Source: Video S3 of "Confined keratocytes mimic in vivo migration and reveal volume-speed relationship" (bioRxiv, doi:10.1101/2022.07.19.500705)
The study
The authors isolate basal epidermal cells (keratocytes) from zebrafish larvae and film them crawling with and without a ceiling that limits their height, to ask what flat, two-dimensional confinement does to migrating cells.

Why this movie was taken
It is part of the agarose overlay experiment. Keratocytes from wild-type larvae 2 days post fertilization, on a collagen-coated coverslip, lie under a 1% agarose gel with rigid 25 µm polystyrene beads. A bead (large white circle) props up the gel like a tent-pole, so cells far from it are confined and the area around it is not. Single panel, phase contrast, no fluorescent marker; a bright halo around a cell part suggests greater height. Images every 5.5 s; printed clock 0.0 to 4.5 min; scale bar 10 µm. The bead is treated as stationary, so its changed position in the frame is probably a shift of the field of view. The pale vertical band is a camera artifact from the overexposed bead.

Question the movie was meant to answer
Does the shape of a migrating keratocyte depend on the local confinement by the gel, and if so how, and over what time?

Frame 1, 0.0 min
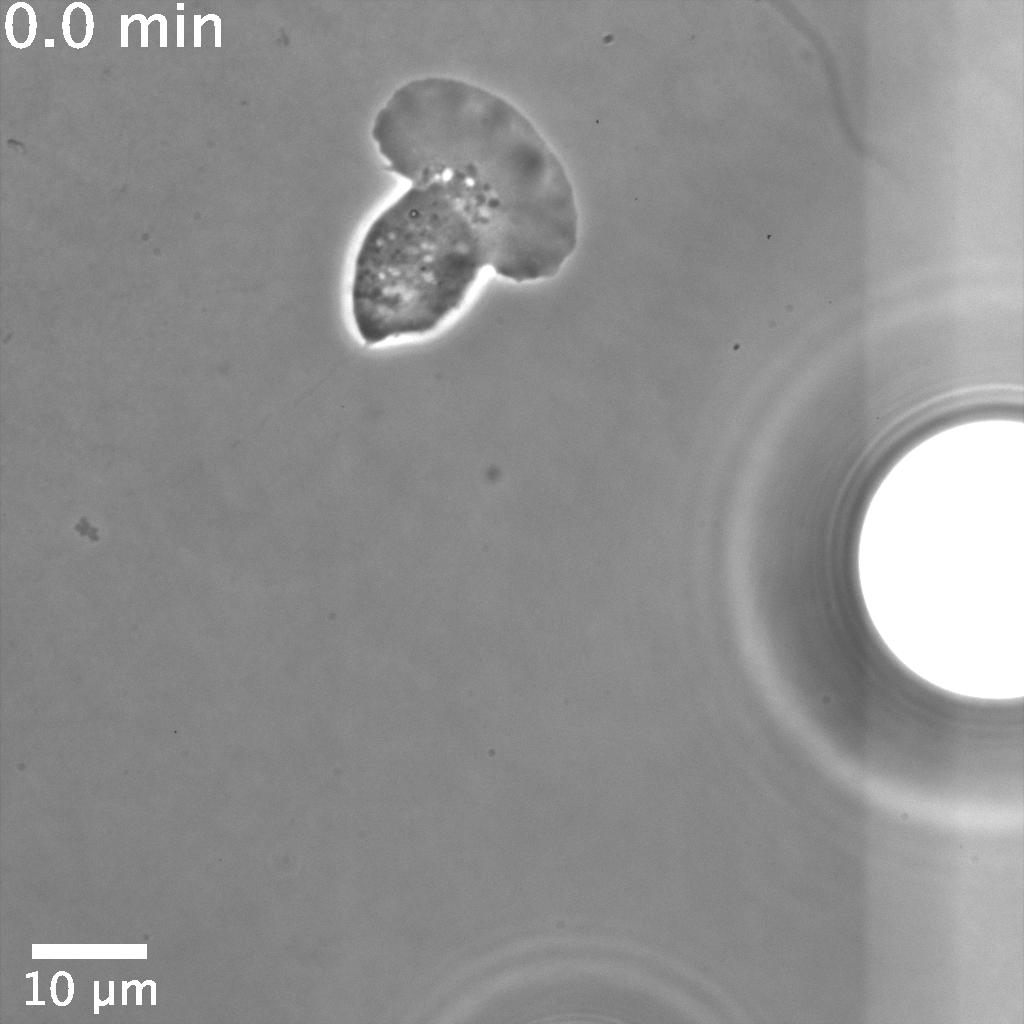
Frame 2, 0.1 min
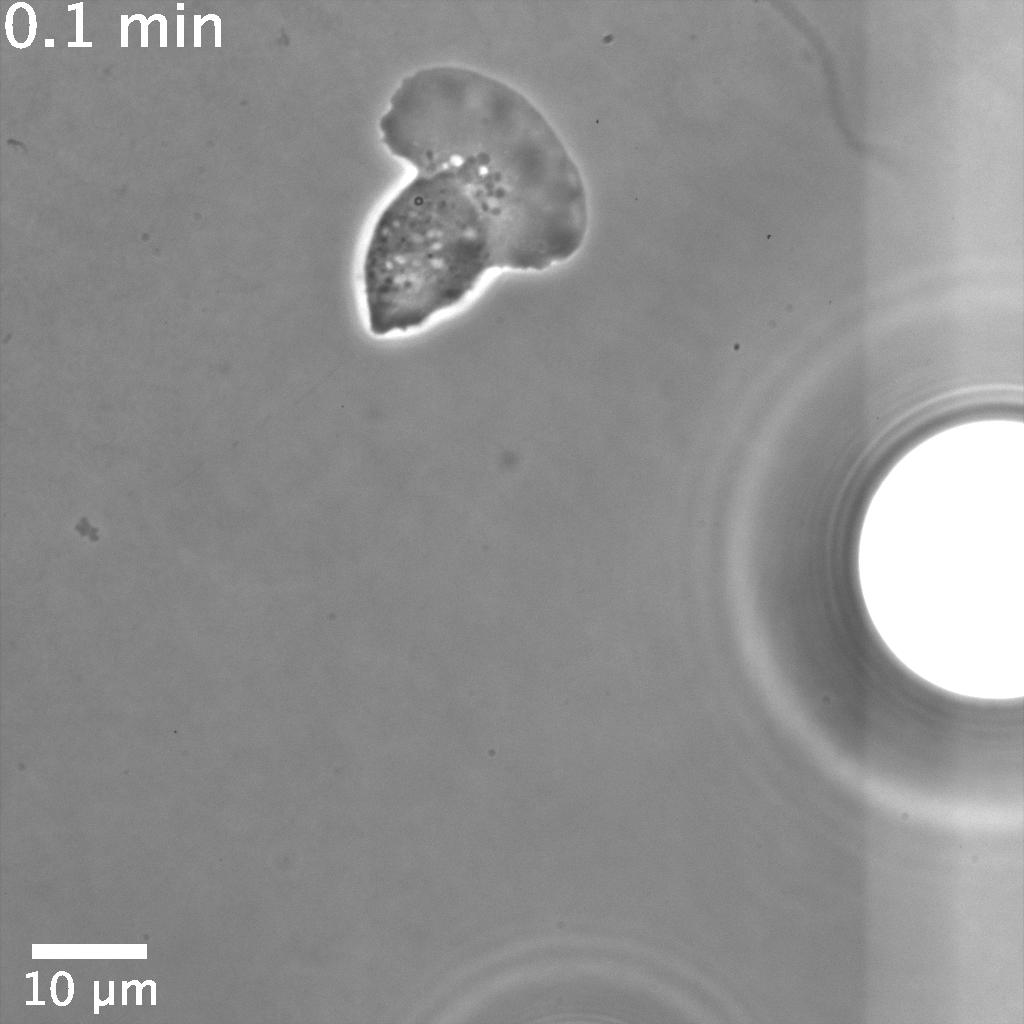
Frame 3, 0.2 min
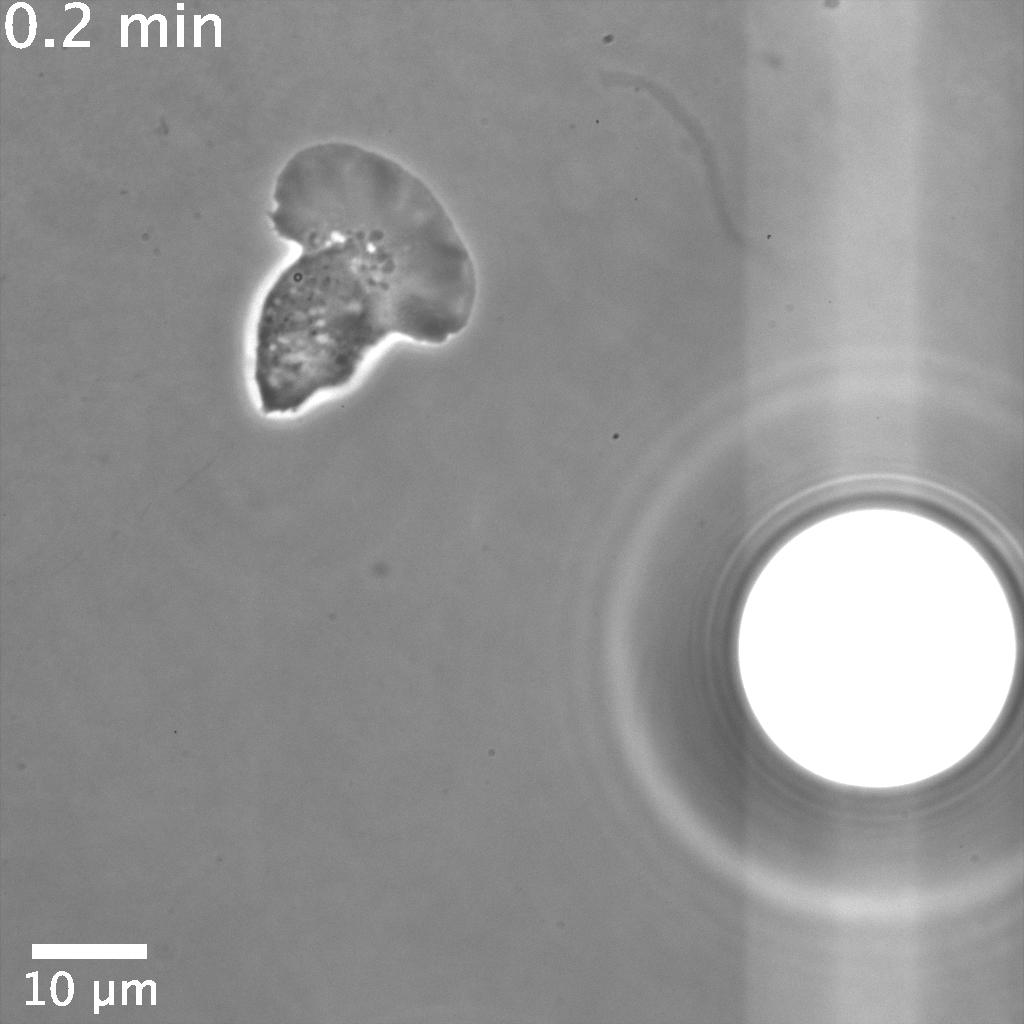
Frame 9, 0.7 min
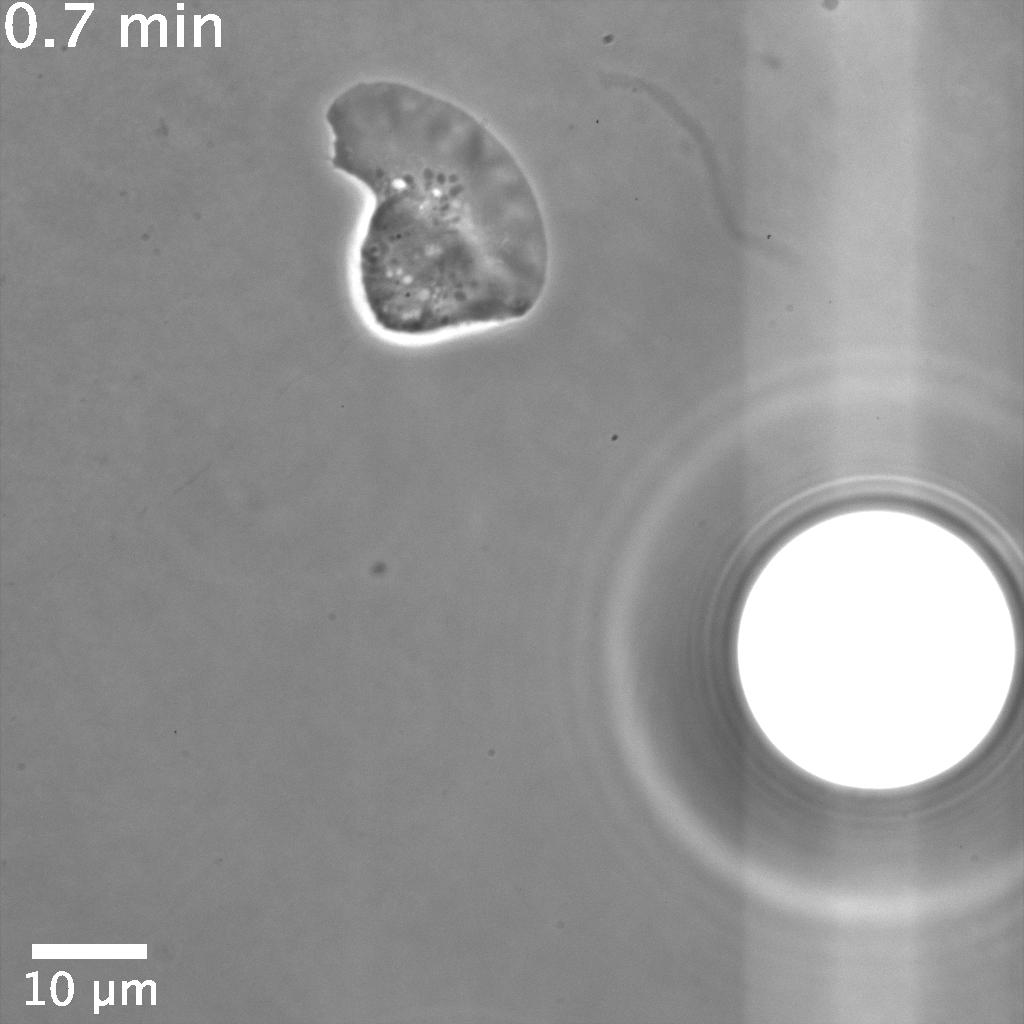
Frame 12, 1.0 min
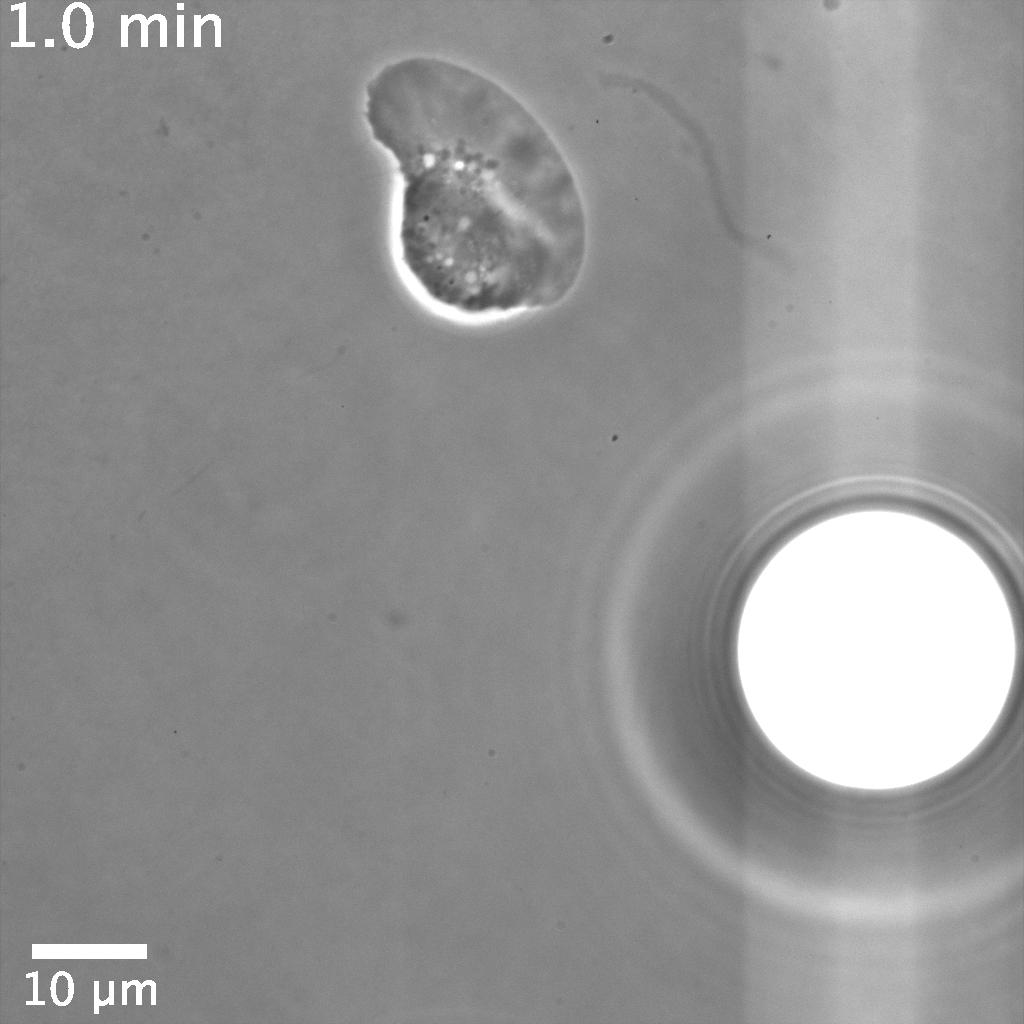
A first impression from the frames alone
The long axis switches before the cell gains much on the bead. Frames show the tapered rear gathered forward and the bead-side notch filled between about 0.2 and 0.7 min, while the leading edge keeps its pace and the whole cell comes only about 2 µm nearer the bead. Most of the total approach comes later. Inference: either ceiling height has a sharp local threshold here, for example a contact line where the gel lifts off, or release of the rear is a cell-autonomous event that only looks confinement-dependent. The movie's central interpretation depends on which is true.

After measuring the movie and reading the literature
Cell reshapes early, before nearing the bead
In one film, a crawling fish skin cell drew in its trailing body and became wider than long within about half a minute, when it had closed only about 7% of its eventual approach to the bead holding up the gel, and most signs of extra height came over a minute later.

What cannot be tested comes first. Gel height under this cell is unknown, no other opened movie shows a cell leaving confinement, and everything below on the early switch is one cell and one event.

The observation itself holds. After registration to the bead, the long axis turns from 117 to 69 degrees between frames 3 and 9, then stays at 65-72 degrees to frame 25. In a fixed direction the cell goes from about 1.15 times longer than wide to about 0.8, crossing at frame 5 or 6 in 12 of 12 settings. Bead and substrate move together across the stage shift just before it.

The change is made by the rear. The front keeps about 0.23 µm/s while the rear goes from 0.22 to 0.36 and back to 0.25, and the tapered tip rounds up by frames 8-9. The centroid gains 2.2 of about 31 µm on the bead. In the one unconfined cell of Video S2 the rear never outpaces the front by more than 0.02 µm/s in 14 windows, against 0.13 here.

A second step follows. The inner halo, the available sign of height, is flat through frame 26 and rises from 24 to 60 µm2 by frame 33, with another axis turn. So the measure detects a visible case and finds no rise in the first step.

Several results go against reading the first step as independent of height. The rim halo widens by about two pixels. The thick rear itself came 4-6 µm nearer the bead, which under a steep tent could mean micrometres of room. A fast rear recurs during the second step, when the halo rises. The cell is nearly round when the axis flips, so the 'switch' is about 4 µm in each dimension. One image is probably missing at 2.3 min.

I therefore favour rear release as a description (45%), with smooth height dependence close behind (35%) and a single threshold less likely, because there are two steps. The cause is untested. An arc in frames 1-2 suggests a second bead about 68 µm away, so distance to one bead may be a poor measure of confinement. Video S4, also one cell, shows shape changing for minutes after height stops falling.

Figure 2C already plots this cell turned at 1 min while far from the bead; the text does not discuss the order. This is a caveat on an illustrative movie and leaves the paper's flat-ceiling population data untouched.

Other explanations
1. Smooth dependence on height under a steep tent, about 35%. For: the thick rear came 3.7-6.2 µm nearer; my estimate for a straight-line tent of 25 µm over about 45 µm gives 2-3 µm more room, comparable with the mean cell heights of 4 and 8 µm; rim halo slightly wider; rear burst recurs with the halo rise; graded shape-height relation across the paper's cells. Against: a further 5 µm of approach (frames 9-24) changed shape little; inner halo flat.
2. Sharp local threshold or gel contact line, about 15%. For: sigmoidal axis. Against: two separate steps in the one cell (frames 3-10 and 25-30); different cell parts crossing one edge could still give two.
3. Delayed recovery or turning, about 5%. S4, 1 cell: height proxy falls from 42 (clipped) to 23-24 px by 1.5-2 min, then stays 23-28, while aspect ratio goes 2.18, 1.27, 2.14 at 1.5, 3.5, 6.5 min. So shape need not follow height at once, at least on lowering.
4. Artefact, under 2%.
Confounder: an arc at the lower edge of frames 1-2 fits a second bead-like ring about 68 µm from the first; its identity is inferred.

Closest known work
Nearest: the source preprint 10.1101/2022.07.19.500705, opened: same cell and transition, at 1-min contours. Left as new: the 5.5-s timing, the rear-only speed-up, and the order of outline change and halo rise in this one cell. Its discussion that the body is carried behind the lamellipodium when confined and above it when not fits.
PMC3086868, passages read: keratocytes crossing adhesion boundaries with leading- and trailing-edge crossing times; differs: adhesion, not ceiling.
PMC10449835, passages read: spontaneous and reversible switching of keratocyte mode with lamellipodium thickness; differs: no gel ceiling or axis flip in passages read.
PMC6050267, PMC12582641: abstract openings only, body rotation and rear retraction by stress fibres.
Classical keratocyte rear detachment was searched, not found in the open corpus; recalled lead only.

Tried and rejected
First segmentation latched onto bead rings, replaced. S2 outlines in checks were contaminated by the drawn white line (a check edges did not move), so those S2 numbers are withdrawn and replaced by; slight mask cuts by labels remain there. Automatic body area and aspect ratio are noisy; body position used only for frames 3-9. First ring fit hit its search limit, repeated. First S4 height measure included the label; the replacement is in pixels and clipped at the top. Strand not used as a reference after frame 12, matches ambiguous. Clock goes 2.2 to 2.4 min between frames 25 and 26, which suggests a skipped image and overstates the sharpness of step 2. Halo is only a proxy for height.

